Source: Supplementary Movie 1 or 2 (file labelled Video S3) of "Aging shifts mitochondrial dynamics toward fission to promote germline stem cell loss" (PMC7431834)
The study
The authors compare mitochondria in germline stem cells (GSCs) of young and aged Drosophila ovaries, and test what mitochondrial fusion and fission do in these cells.

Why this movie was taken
It is part of the live imaging of mitochondria in GSCs. nos-GAL4 drives mito-GFP in the germline of dissected, living ovarioles, filmed by lattice light-sheet microscopy (100 z-planes per time point). The frames are computed 3D surface renderings, not raw fluorescence. Purple: mitochondria. Yellow: mitochondria classed as fragmented (volume below 0.05 µm³). Red: cap cells of the niche, from Hoechst DNA stain; Hoechst signal from all other cells was removed. Single view, first 10 time points. The legend gives about 2 s intervals; the printed clock runs from 0 to 28.125 s, about 3.1 s per frame. Scale bar 2 µm.

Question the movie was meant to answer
How do the size, shape, position and connections of mitochondria in a GSC change, if at all, over these time points?

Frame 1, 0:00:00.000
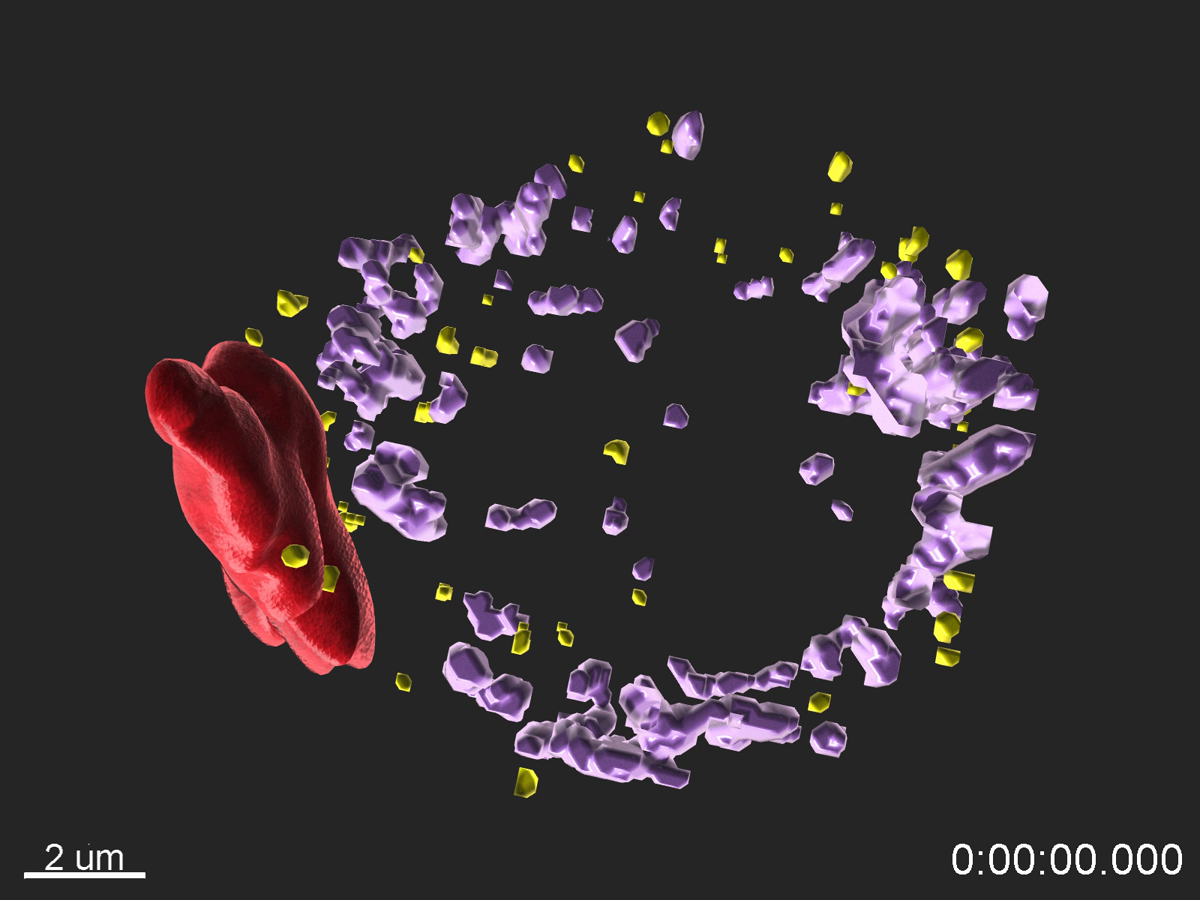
A germline stem cell (GSC) sits against its niche, the cap cells, whose Hoechst-stained nuclei form the compact group at one side. In the fly ovary, cap cells hold GSCs by E-cadherin junctions and supply BMP signals that keep them undifferentiated; a daughter displaced from the niche normally begins differentiating (PMC6688100). Mitochondria in such cells are remodelled by fusion (Marf on the outer membrane, Opa1 on the inner) and by Drp1-driven fission. The fly is probably the 8-week-old one: the study's two other movies share a 2.5 s clock, unlike the 3.1 s here, and one of them fits the description of a young cell.

At the start, this GSC holds a mixed, mostly discontinuous mitochondrial population. Mito-GFP surfaces form a shell about 12 µm across around a sparsely occupied centre, which is probably the large nucleus, its Hoechst signal removed. The largest cluster lies opposite the niche, beside a chain of joined lobes; other clumps and short rods face the cap cells or line the cell's flank. About 40 fragments under 0.05 µm³ are scattered among them, some near the niche; the presumed young cell shows only about a dozen and a denser shell. Their size suits fission products, but one time point cannot show division, and surface thresholding can break thin tubules or merge close neighbours, so connections remain provisional.

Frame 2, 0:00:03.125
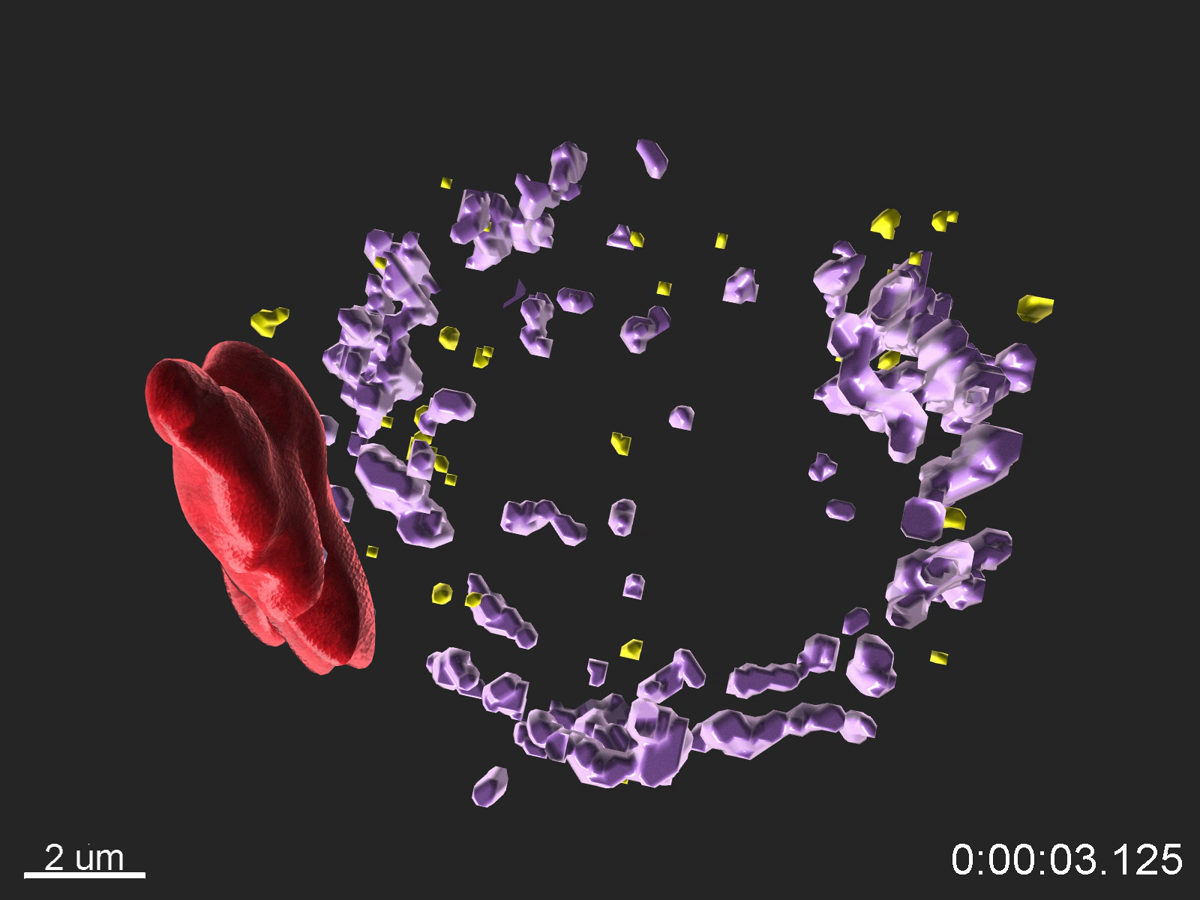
Over these three seconds the GSC keeps its mitochondria in the same territories, while contacts and outlines within them shift. Small isolated mitochondria near the cell's middle stay within about 0.1-0.2 µm of where they were, arguing against whole-cell drift or fast directed transport there.

Opposite the niche, the chain of joined lobes now shows a gap, leaving a rod with one lobe and a separate ring-like clump; the large cluster above it opens into an arm around a space. Along the flank an arched pair comes apart as one lobe meets a neighbouring rod, and a longer chain of lobes appears. These fit fission and fusion, or tubules bending and sliding past each other.

Visible fragments fall from roughly 40 to under 30, perhaps partly through fusion. So many simultaneous changes, however, make size-threshold crossings and unstable surface segmentation a strong alternative, so no single division or fusion is established yet.

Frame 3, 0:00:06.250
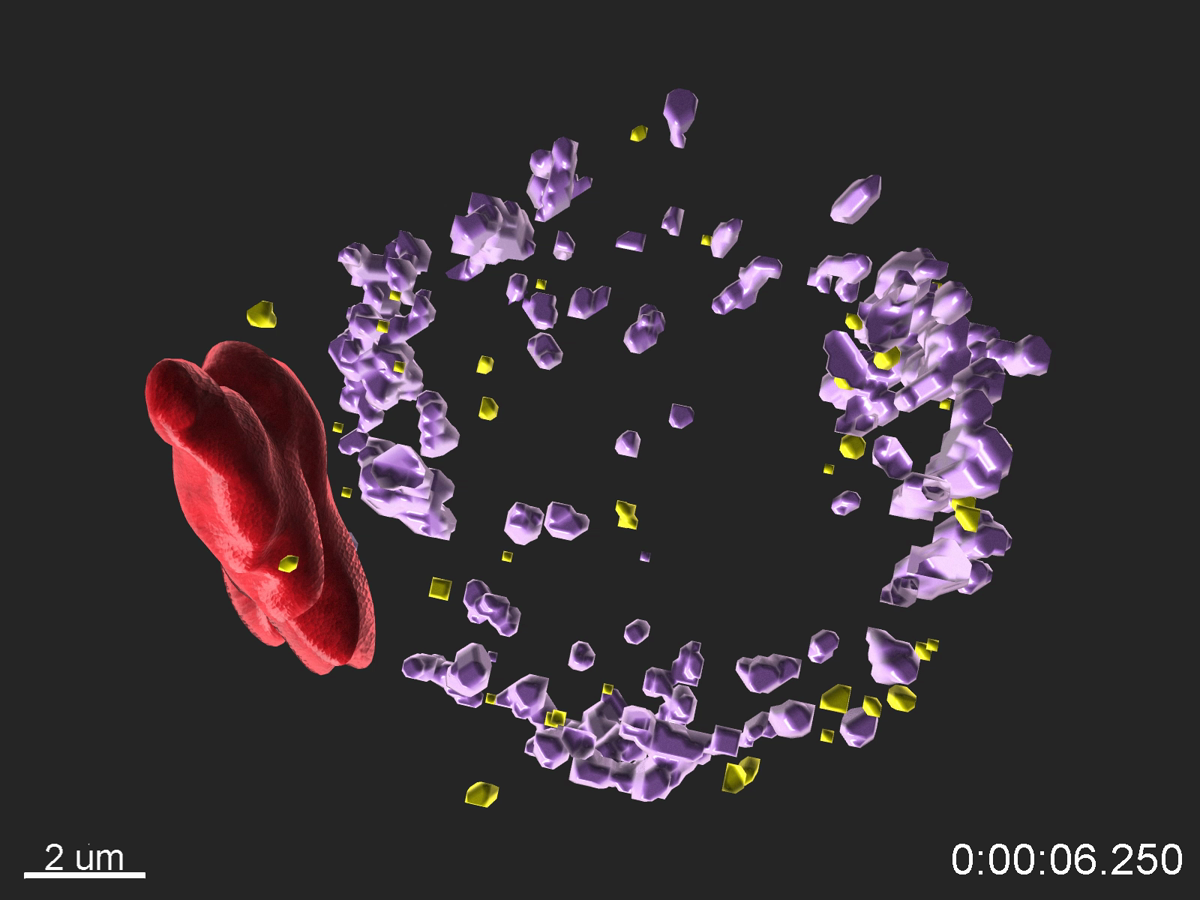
The GSC's mitochondrial shell stays in place against the niche while its local connections change again. Near the cell's middle, one mitochondrion classed as a fragment is now above the size limit and a neighbour has dropped below it, both almost in place and with no visible partner. Close by, another mitochondrion has been replaced by a speck about 0.2 µm wide that is not classed as a fragment, although it looks smaller than most that are. The fragment class therefore follows visible size only loosely, and a change of class alone is not evidence of fission.

The best division candidate is a wavy rod about 1.4 µm long on the niche-facing side of the cell's interior, now two rounded bodies separated by a narrow gap in the same position. Drp1 constriction could do this, though a thin bridge may simply have fallen below the surface threshold. Along the flank, the long chain has broken into shorter pieces with several fragments nearby. Opposite the niche, the cluster's arm is interrupted, yet the rod beside it now joins the cluster. Gains and losses of contact therefore coexist, with no clear net shift toward fragmentation.

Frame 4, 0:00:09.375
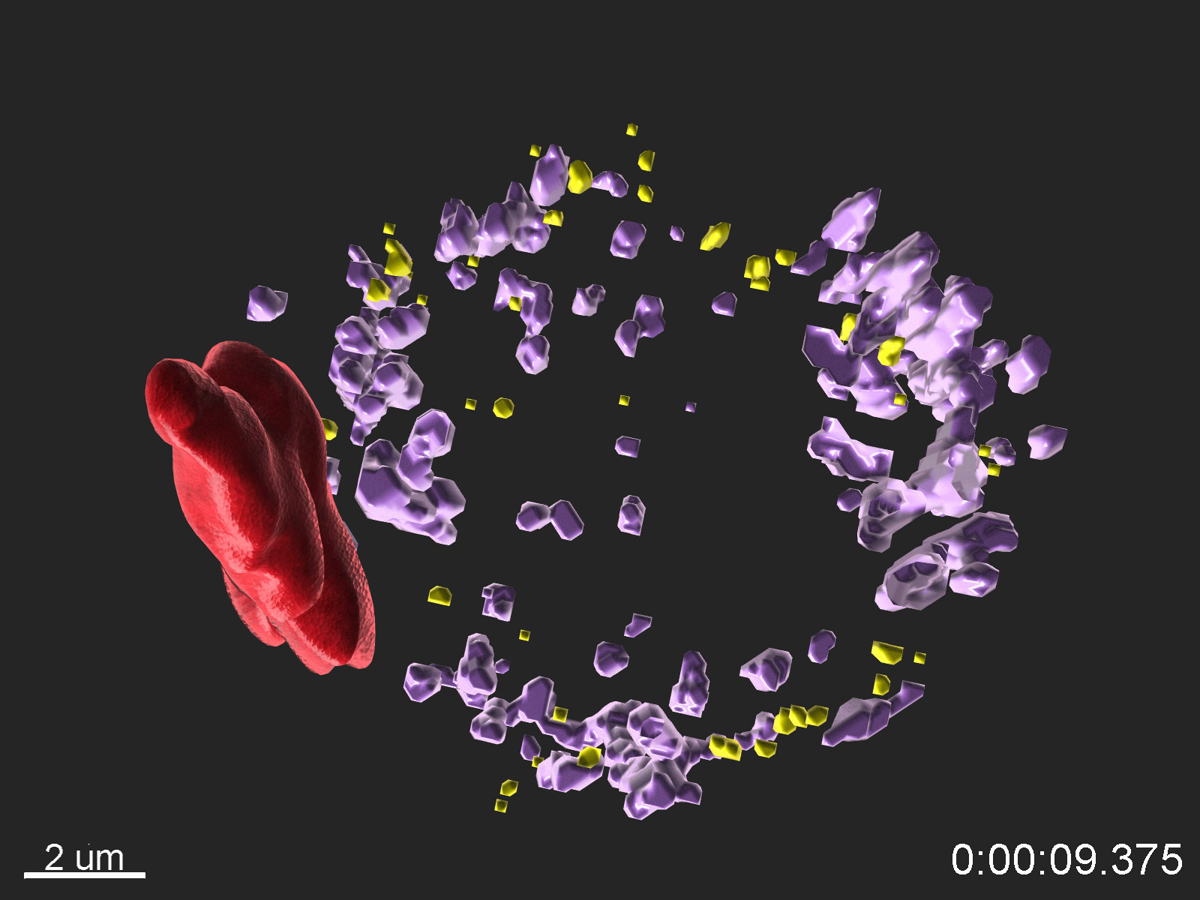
The GSC again gains and loses mitochondrial contacts without moving its mitochondria as a whole. Its most striking change is along the flank, where the pieces of the former long chain give way to a row of five or six fragments spread over about 2 µm on nearly the same line. Serial Drp1 cuts could leave such beads, but so could a thin tubule dimming between its thicker parts.

The two bodies read last time as the best division candidate now touch again in the same place. This weakens that reading: a thin bridge hovering around the surface threshold, or a brief re-contact, would do as well. A second break is a bent rod about 1.4 µm long between the cell's middle and the large cluster, replaced by separate pieces along the same line, some below the size limit. At the cluster's inward edge, an oval mitochondrion and a neighbouring fragment give way to one 1.4 µm rod, a possible fusion. None of these shows mixing or separation of contents.

In the cell's middle, a fragment regains the larger class almost in place, again without a visible partner. Visible fragments return to nearly 40, close to the starting number, suggesting fluctuation rather than progressive fragmentation.

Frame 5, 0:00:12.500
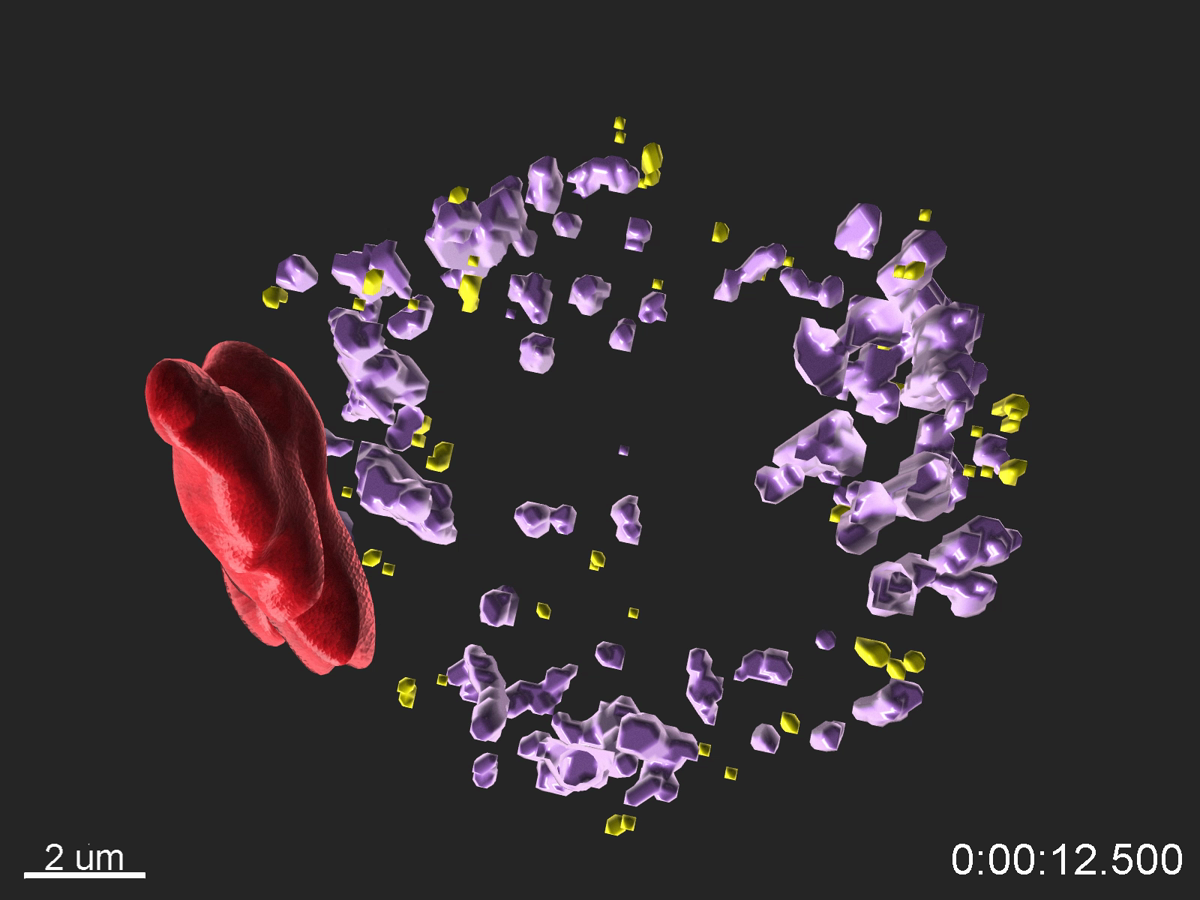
The GSC's mitochondrial contacts still look reversible or unresolved, while its overall mitochondrial shell stays in place. The bent rod now weakens as a fission candidate: along nearly the same line, its pieces are again a continuous body about 1.4 µm long. Rapid refusion is possible, but a dim bridge recrossing the surface threshold explains it more simply. The row of fragments on the flank has not lasted either; three fragments and two larger bodies now lie in its area. The possible fusion product at the cluster's inward edge is replaced by a broader body with a lobe reaching toward the cell's middle, through turning, reshaping or changed segmentation.

In the interior, two lobed mitochondria each become two bodies with a gap, while the pair that re-touched last time stays joined by a narrow neck. Facing the niche, a clump loses its protruding arm; a separate two-lobed body about 0.4 µm away, with fragments beside it, may be that arm detached. At the cluster's outer edge, fragments appear near where two larger bodies lay; fission, movement or signal loss could each contribute. Visible fragments remain near 40, so there is still no net fragmentation.

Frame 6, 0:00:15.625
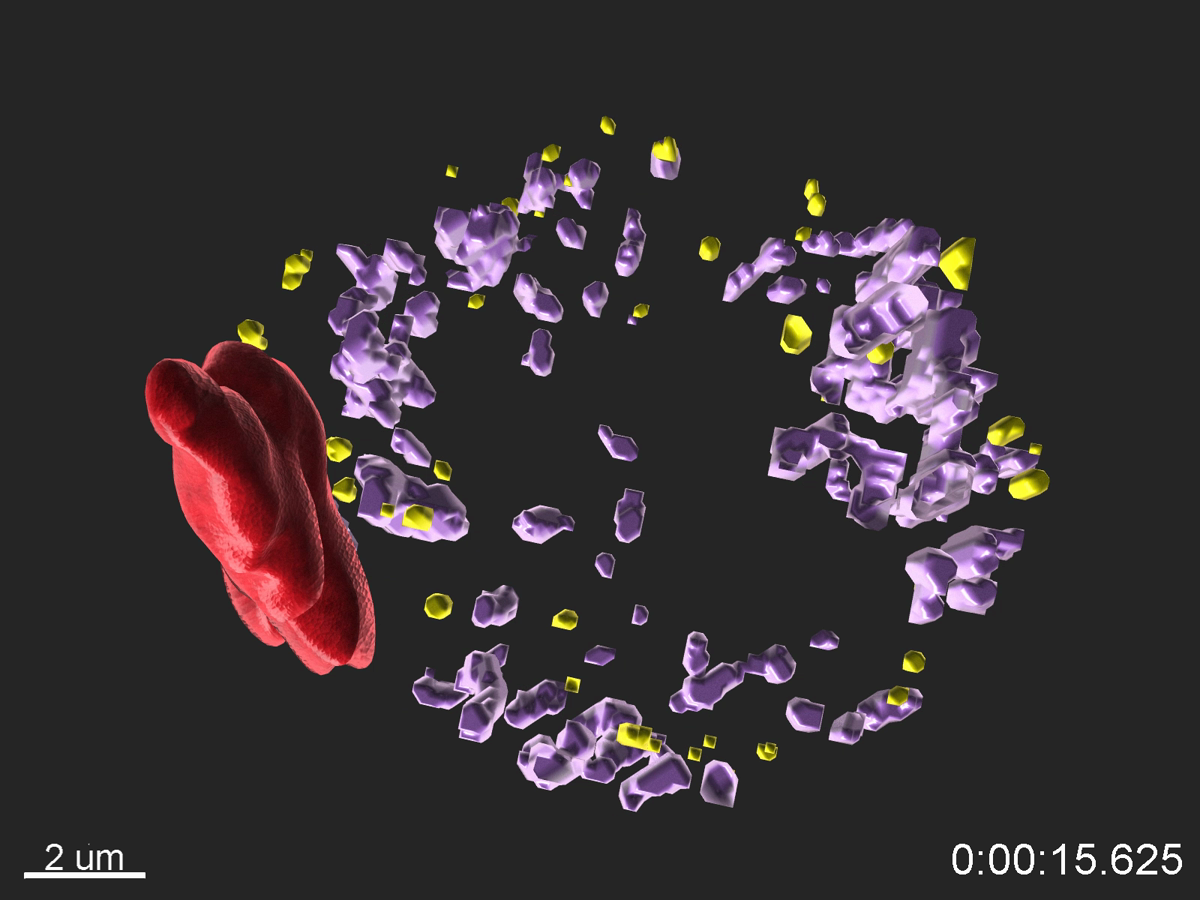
The GSC now shows its mitochondria regaining contacts in several places, with the overall shell still in place. The clearest case is opposite the niche, where a lobe separates by a narrow gap from a large neighbour and joins the body at the cluster's inward edge as one branched body. Partner exchange by fission and fusion could do this, but so could tubules shifting between near-contacts. Above it, a chain of small lobes now runs into the cluster where separate bodies lay, while the bent rod beside that chain stays continuous and separate. Along the flank, two rods become one forked body, a possible fusion.

Elsewhere, losses of contact persist. Facing the niche, the arm lost from the clump has not returned: a thin separate rod lies across a gap from the clump, with fragments beside and over it. In the interior, one mitochondrion that came apart last time remains two bodies, and where the other lay toward the cell's middle, one piece persists while the other gives way to a fragment and a speck. Only the necked pair now reads as a single spindle.

Visible fragments stay between 35 and 40. Some look larger than bodies placed in the non-fragment class, though hidden depth limits this comparison. More contact therefore does not yet mean a net rise in fusion.

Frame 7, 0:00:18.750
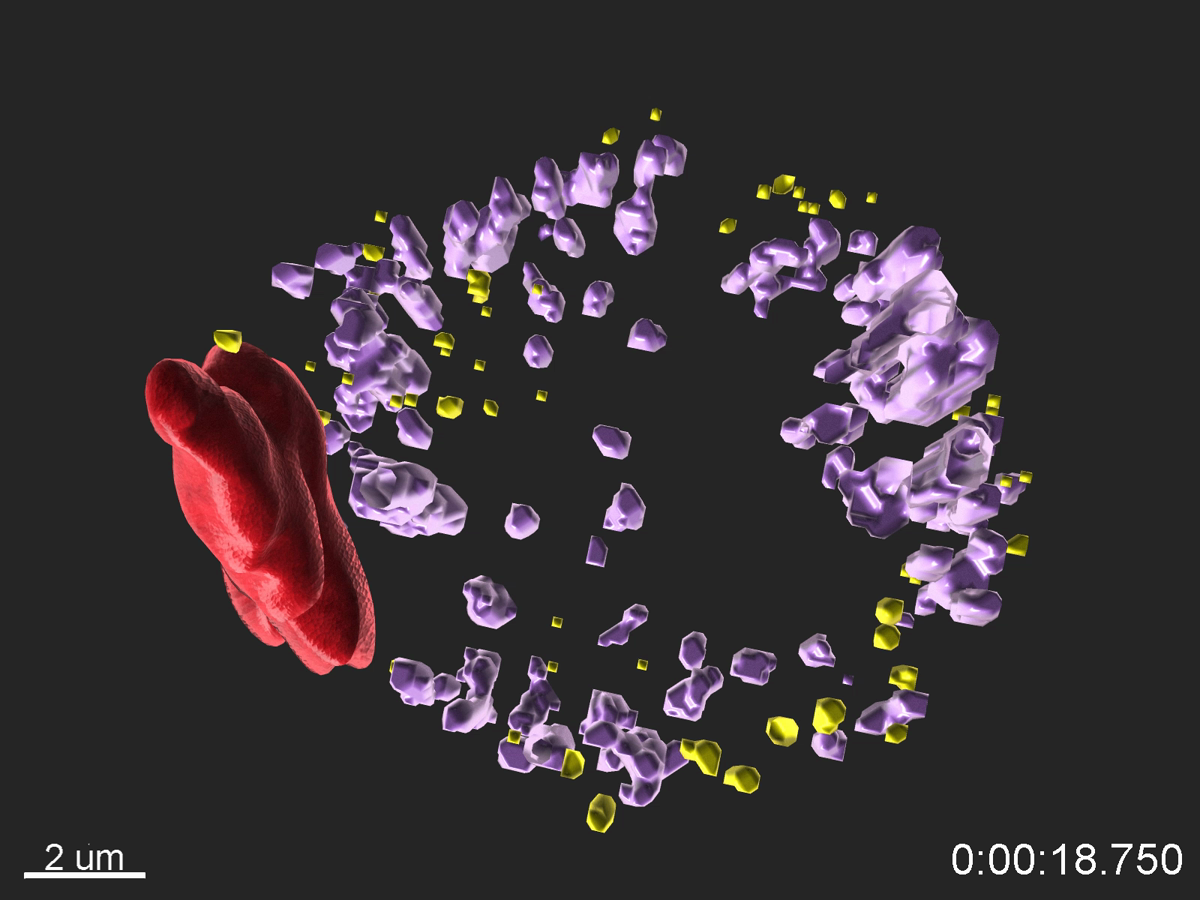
The GSC's mitochondria lose several of the contacts they had just gained, though the shell around the cell's centre stays in place. Opposite the niche, the branched body comes apart: the inward-edge body is separate again, and its former partner lobe once more abuts the large neighbour. This weakens my partner-exchange reading and favours tubules shifting between near-contacts, or unstable segmentation. The forked body on the flank is also two bodies again, so that fusion candidate did not last.

The large cluster becomes more compact and loses its bridge to the mass below, with a few specks in the gap. Drp1 could cut there, but one time point cannot show it. Beside the cluster, the bent rod and nearby bodies now form a loop, a new possible fusion. On the niche-facing side of the interior, the spindle shortens from about 1.1 to 0.65 µm with no fragment left touching it, which suits turning in depth or loss of a dim end better than a cut.

Visible fragments rise to nearly 50, the highest so far. Many are tiny specks that appeared together in separate regions, so threshold noise is as likely as a burst of fission. The isolated mitochondria near the cell's middle barely move.

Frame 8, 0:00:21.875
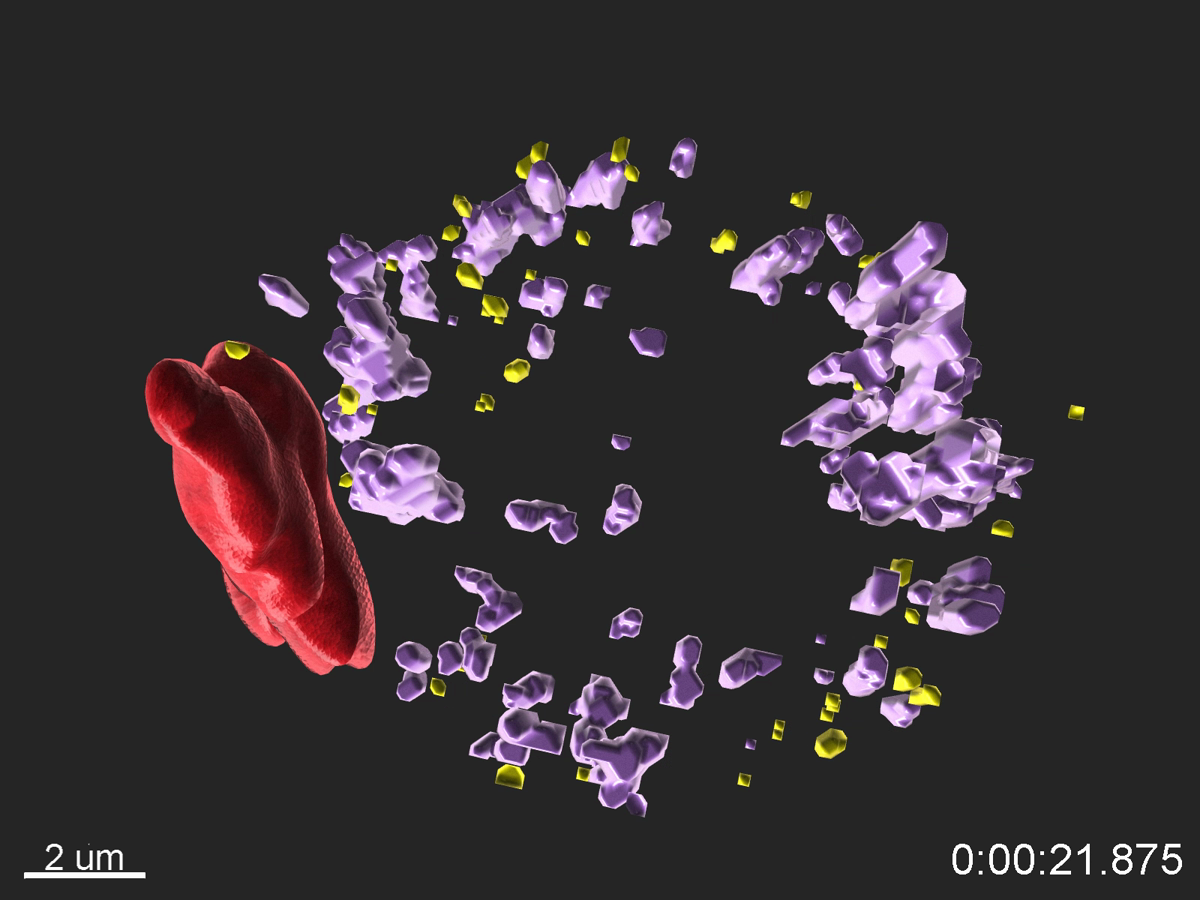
The GSC regains contacts mainly among mitochondria opposite the niche, while the shell around its centre persists. The mass below the large cluster merges with its large neighbour into one broad body, possibly by fusion or simply by packing closer. The rod above lengthens and reaches the cluster, but a group farther along the flank now sits across a gap. The loop I called a possible fusion has become a compact rod without a hole, so it may have been a bent mitochondrion.

Near the cell's middle, positions hold better than sizes: one isolated mitochondrion shrinks to a speck in place and a small one nearby disappears. Another extends toward them into a two-lobed body about 1.2 µm long, through stretching, turning or fusion.

Visible fragments fall back to nearly 40. Several larger ones along the flank are gone or replaced by specks, so last time's rise was not sustained fragmentation. With volumes this unstable, measurement fluctuation probably contributes to the changes in contact as well.

